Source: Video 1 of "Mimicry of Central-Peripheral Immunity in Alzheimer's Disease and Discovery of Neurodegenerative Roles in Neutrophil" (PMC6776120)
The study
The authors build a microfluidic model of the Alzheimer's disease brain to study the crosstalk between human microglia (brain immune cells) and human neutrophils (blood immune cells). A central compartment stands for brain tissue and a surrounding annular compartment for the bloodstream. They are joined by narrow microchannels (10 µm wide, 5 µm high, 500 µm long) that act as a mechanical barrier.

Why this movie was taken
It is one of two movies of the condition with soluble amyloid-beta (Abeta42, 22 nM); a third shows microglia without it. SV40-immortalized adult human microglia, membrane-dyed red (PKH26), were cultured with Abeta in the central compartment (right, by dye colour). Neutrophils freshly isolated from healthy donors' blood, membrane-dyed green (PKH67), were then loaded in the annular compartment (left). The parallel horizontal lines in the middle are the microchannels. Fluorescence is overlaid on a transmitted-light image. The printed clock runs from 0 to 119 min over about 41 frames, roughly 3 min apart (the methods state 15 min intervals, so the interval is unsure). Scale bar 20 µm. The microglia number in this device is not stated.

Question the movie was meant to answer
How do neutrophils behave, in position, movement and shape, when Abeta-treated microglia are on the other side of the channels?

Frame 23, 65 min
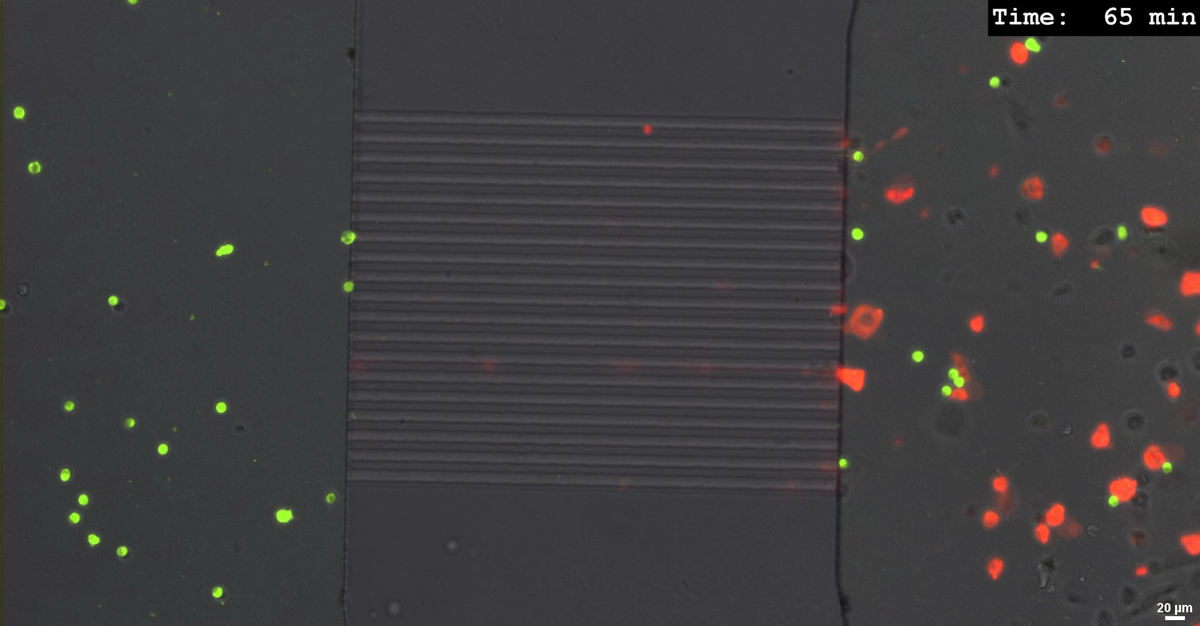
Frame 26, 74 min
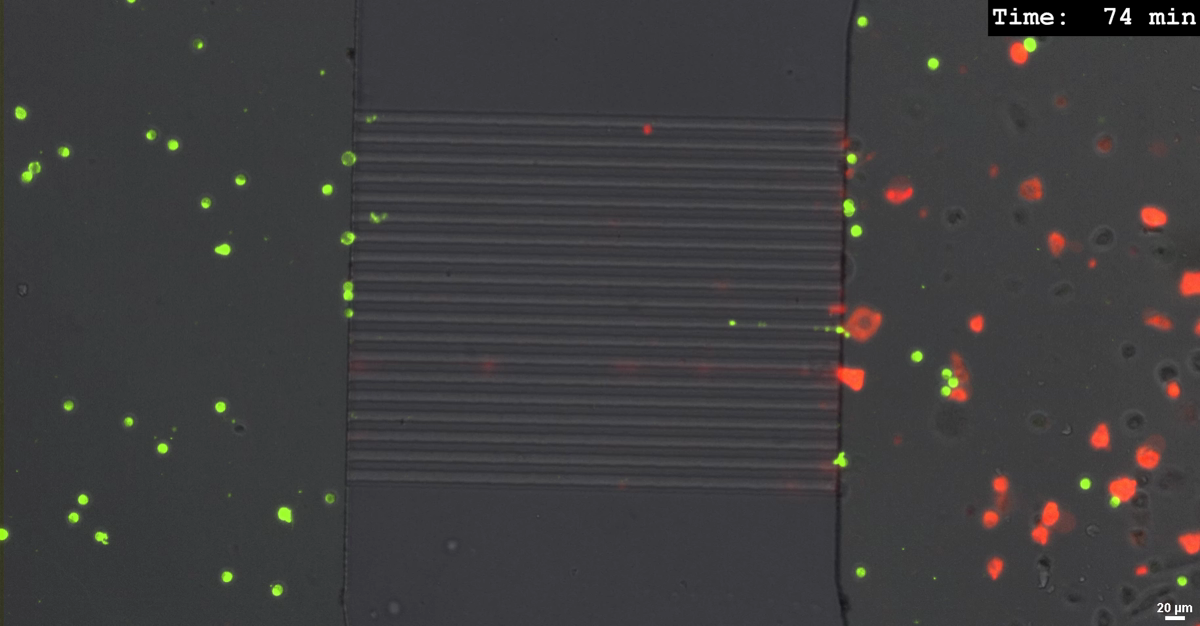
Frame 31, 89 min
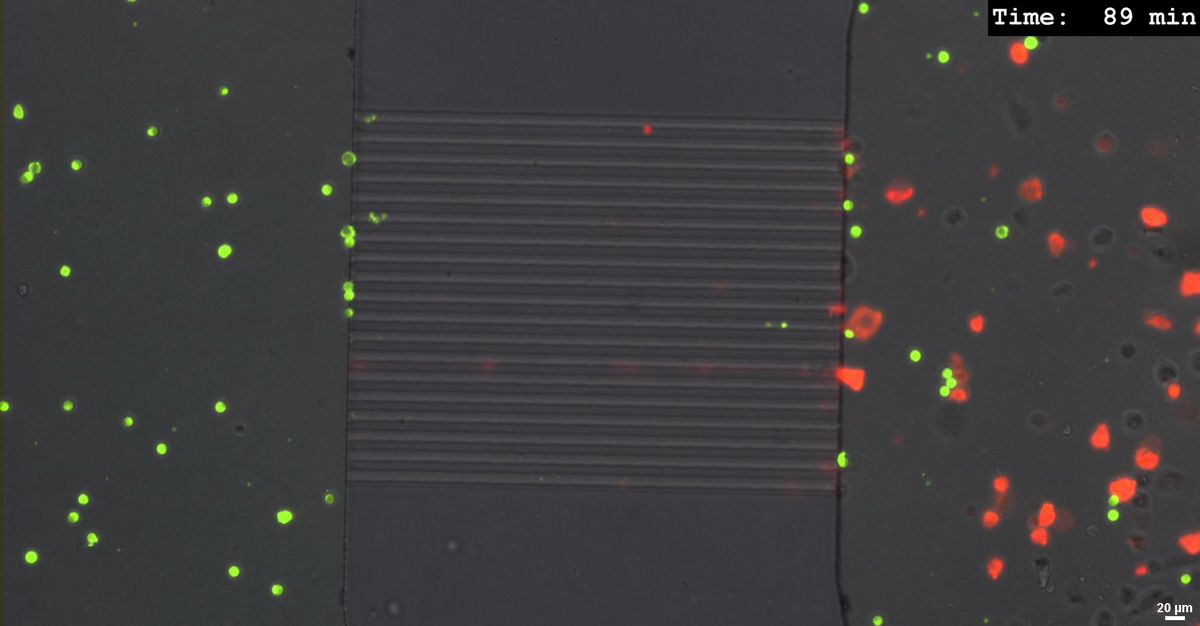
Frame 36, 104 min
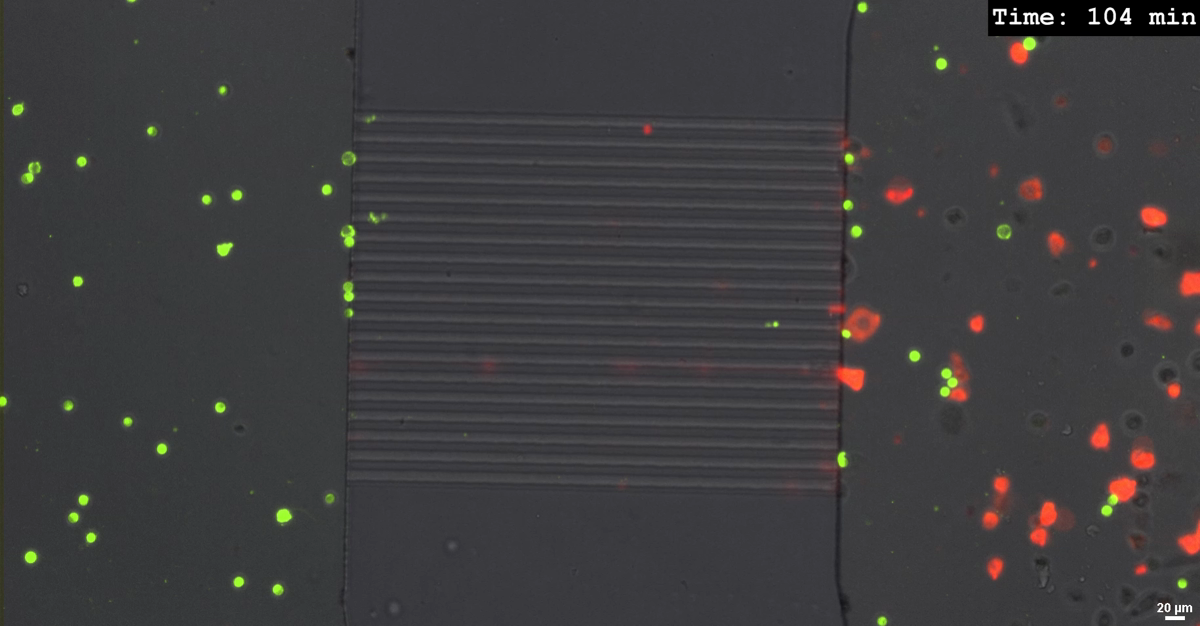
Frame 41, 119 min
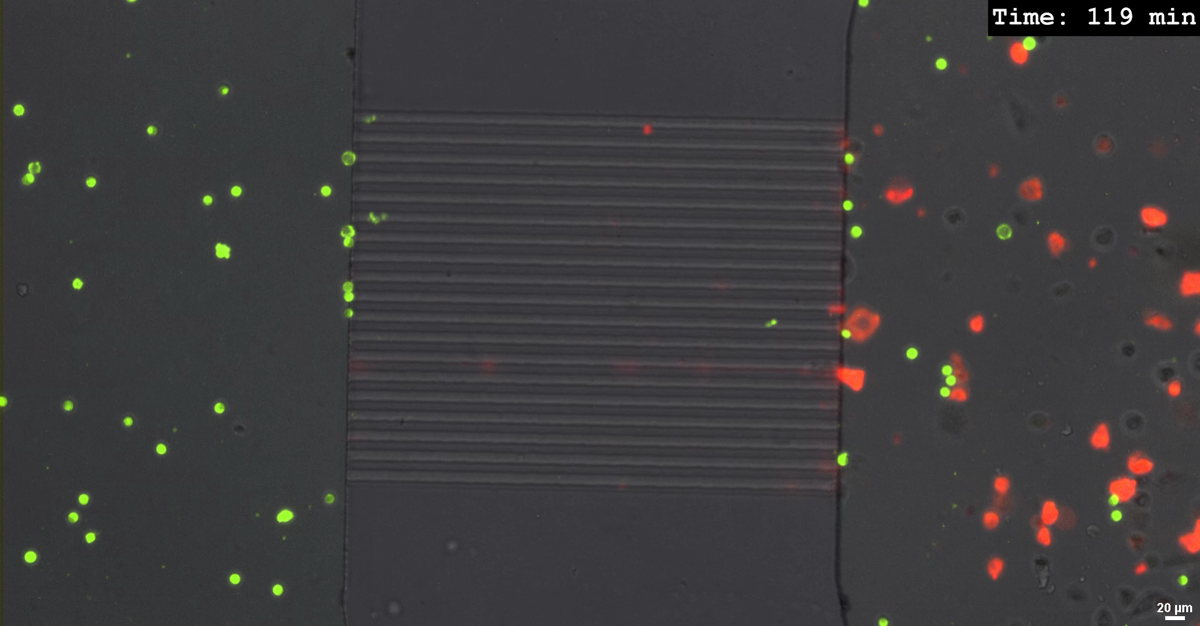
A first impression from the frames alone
One settled neutrophil changes from a bright body to a swollen, dim ring, a possible lytic death or early NETosis event. Seen: at 77-89 min this neutrophil is bright with a dark spot. By 95 min it is a larger, dimmer, speckled ring, and it keeps that form in place to 119 min. Neighbouring neutrophils stay compact and bright, so field-wide focus loss or bleaching does not explain it. Established: lytic death (NETosis, necroptosis, pyroptosis) makes neutrophils round up, swell and become permeable. Inference: the labelled interior was lost or diluted and a membrane ghost remained. The notes treat this cell only as a drifter that stopped. Similar ring-like cells sit at the channel mouths, one from the start, so damage need not come from microglia.

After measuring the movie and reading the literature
One neutrophil swells into a dim ring
One of about a dozen neutrophils on the brain side widened and turned from a filled green ball into a dim-centred ring within about 10 minutes and stayed so for nearly half an hour; this may be swelling in a dying cell, but death was not tested and a similar change occurred on the blood side.

The death reading is untested: no impermeant DNA dye, nuclear stain or z-stack exists, so these movies cannot separate lysis, NETosis and flattening.

What is seen is real. One of 12-14 brain-side neutrophil objects was a compact, filled ball until clock 86 min. Over the next two or three frames its centre fell from about 174 to 73 grey levels while it widened from 14.4 to 16.8 µm, and the ring then persisted to 119 min. By steepest edge the radius grew by 35%, while two control cells stayed constant. Its rim is as sharp as a compact cell's, and 31 tracked controls kept their total signal (median ratio 1.00), so defocus and bleaching are unlikely.

Several measurements limit the first reading. Total green fell only 12%, inside the control range of 0.77-1.18, so most label was not lost. The neighbours' 'bright' interiors are clipped in 11 of 12 brain-side objects, so only their size, not their interior, serves as a control. The cell was still drifting when the change began, apparently with nearby specks, and its arrest coincides with its widening, which also fits adhesion.

A stationary blood-side neutrophil, 1 of 18-25 objects there, also went from filled to ring between about 23 and 47 min, with an 11% signal fall but little widening. Ring cells sat at the blood-side channel mouths, one from frame 1. Video 2 holds one weak, noisy blood-side example. Video 3, without Abeta, has five frames and cannot test absence. Proximity to microglia is therefore not required; what causes the change is unknown.

I favour swelling of an injured or dying cell at about 50%. If spherical, its volume rose 1.6- to 2.4-fold, beyond the 15% of chemoattractant swelling. Expansion of an unlabelled nucleus to the membrane, the known pre-rupture stage of NETosis (Neubert 2018), would give such a ring, and 2-4% of untreated neutrophils reach NETosis anyway. Flattening on adhesion, about 33%, is the main rival. The source paper reports enlarged recruited neutrophils as activated (Fig 5, Supp Fig 5), but with bright centres, opposite to this cell. Figs 2-4 and the remaining supplement do not address it.

What remains new is small: one unremarked cell of a known kind. An impermeant DNA dye with a nuclear stain and a z-stack, counted in both compartments with and without Abeta, would decide.

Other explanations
1) Adhesion with flattening/activation, about 33%: for, widening coincides with arrest (frames 31-33), total signal conserved, the paper describes enlarged recruited neutrophils as activated. Against: those are bright-centred discs (Fig 5A-B, Supp Fig 5), this is rim-bright; the blood-side cell became a ring without having moved. No z data decide. 2) Reorientation/rolling or internal redistribution of dye in a living cell, about 12%: the bright patch shifts in frames 28-33, and this fits the blood-side cell, which barely widens. Against: does not explain the target's lasting widening. 3) Lift out of focus, about 3%: edge not blurred. 4) Bleaching, clipping or scaling, about 2%: control totals stable; the target was mostly unclipped. Microglia- or Abeta-specific killing is a separate claim, unsupported: rings also occur on the blood side, one at frame 1.

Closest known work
Nearest opened: PMC6138659 (Neubert 2018, passages opened): human neutrophils, PKH26 membrane plus chromatin dye, real time; chromatin swells to the membrane in minutes, cell rounds, then ruptures. Same: round shape and minutes timescale. Differs: PMA/LPS/ionophore, DNA label, rupture seen. Source PMC6776120 (opened): enlarged recruited neutrophils in the same compartment and dye, bright-centred, called activation. PMC5423591 (passages opened): 2-4% NETotic unstimulated neutrophils over 3 h, spontaneous death after 3 h. PMC10418979 (passages opened): flattening, then larger diameter and nuclear swelling after activators. PMC10776763 (passages opened): tracked mouse neutrophils swell and lyse over hours. PMC11219036 (passages opened): 15% chemoattractant swelling. PMC7846803 (abstract only): tumour fibroblast amyloid beta drives NETs. Left as new: only that one unremarked cell of this kind is visible in this chip's movie.

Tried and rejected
Defocus (edge width not increased); bleaching (control median total 1.00); repeated frames in the main movie (all consecutive frames differ); loss of most label (only about 12%); transmitted/blue layer for membrane integrity (unusable); microglial specificity (blood-side rings); neighbours as proof of intact interiors (11 of 12 brain-side objects too clipped at frame 41). The detector recovers the rings seen by eye in the main movie; its negatives in Videos 2-3 and in clipped cells are weak. Searches found nothing closer.

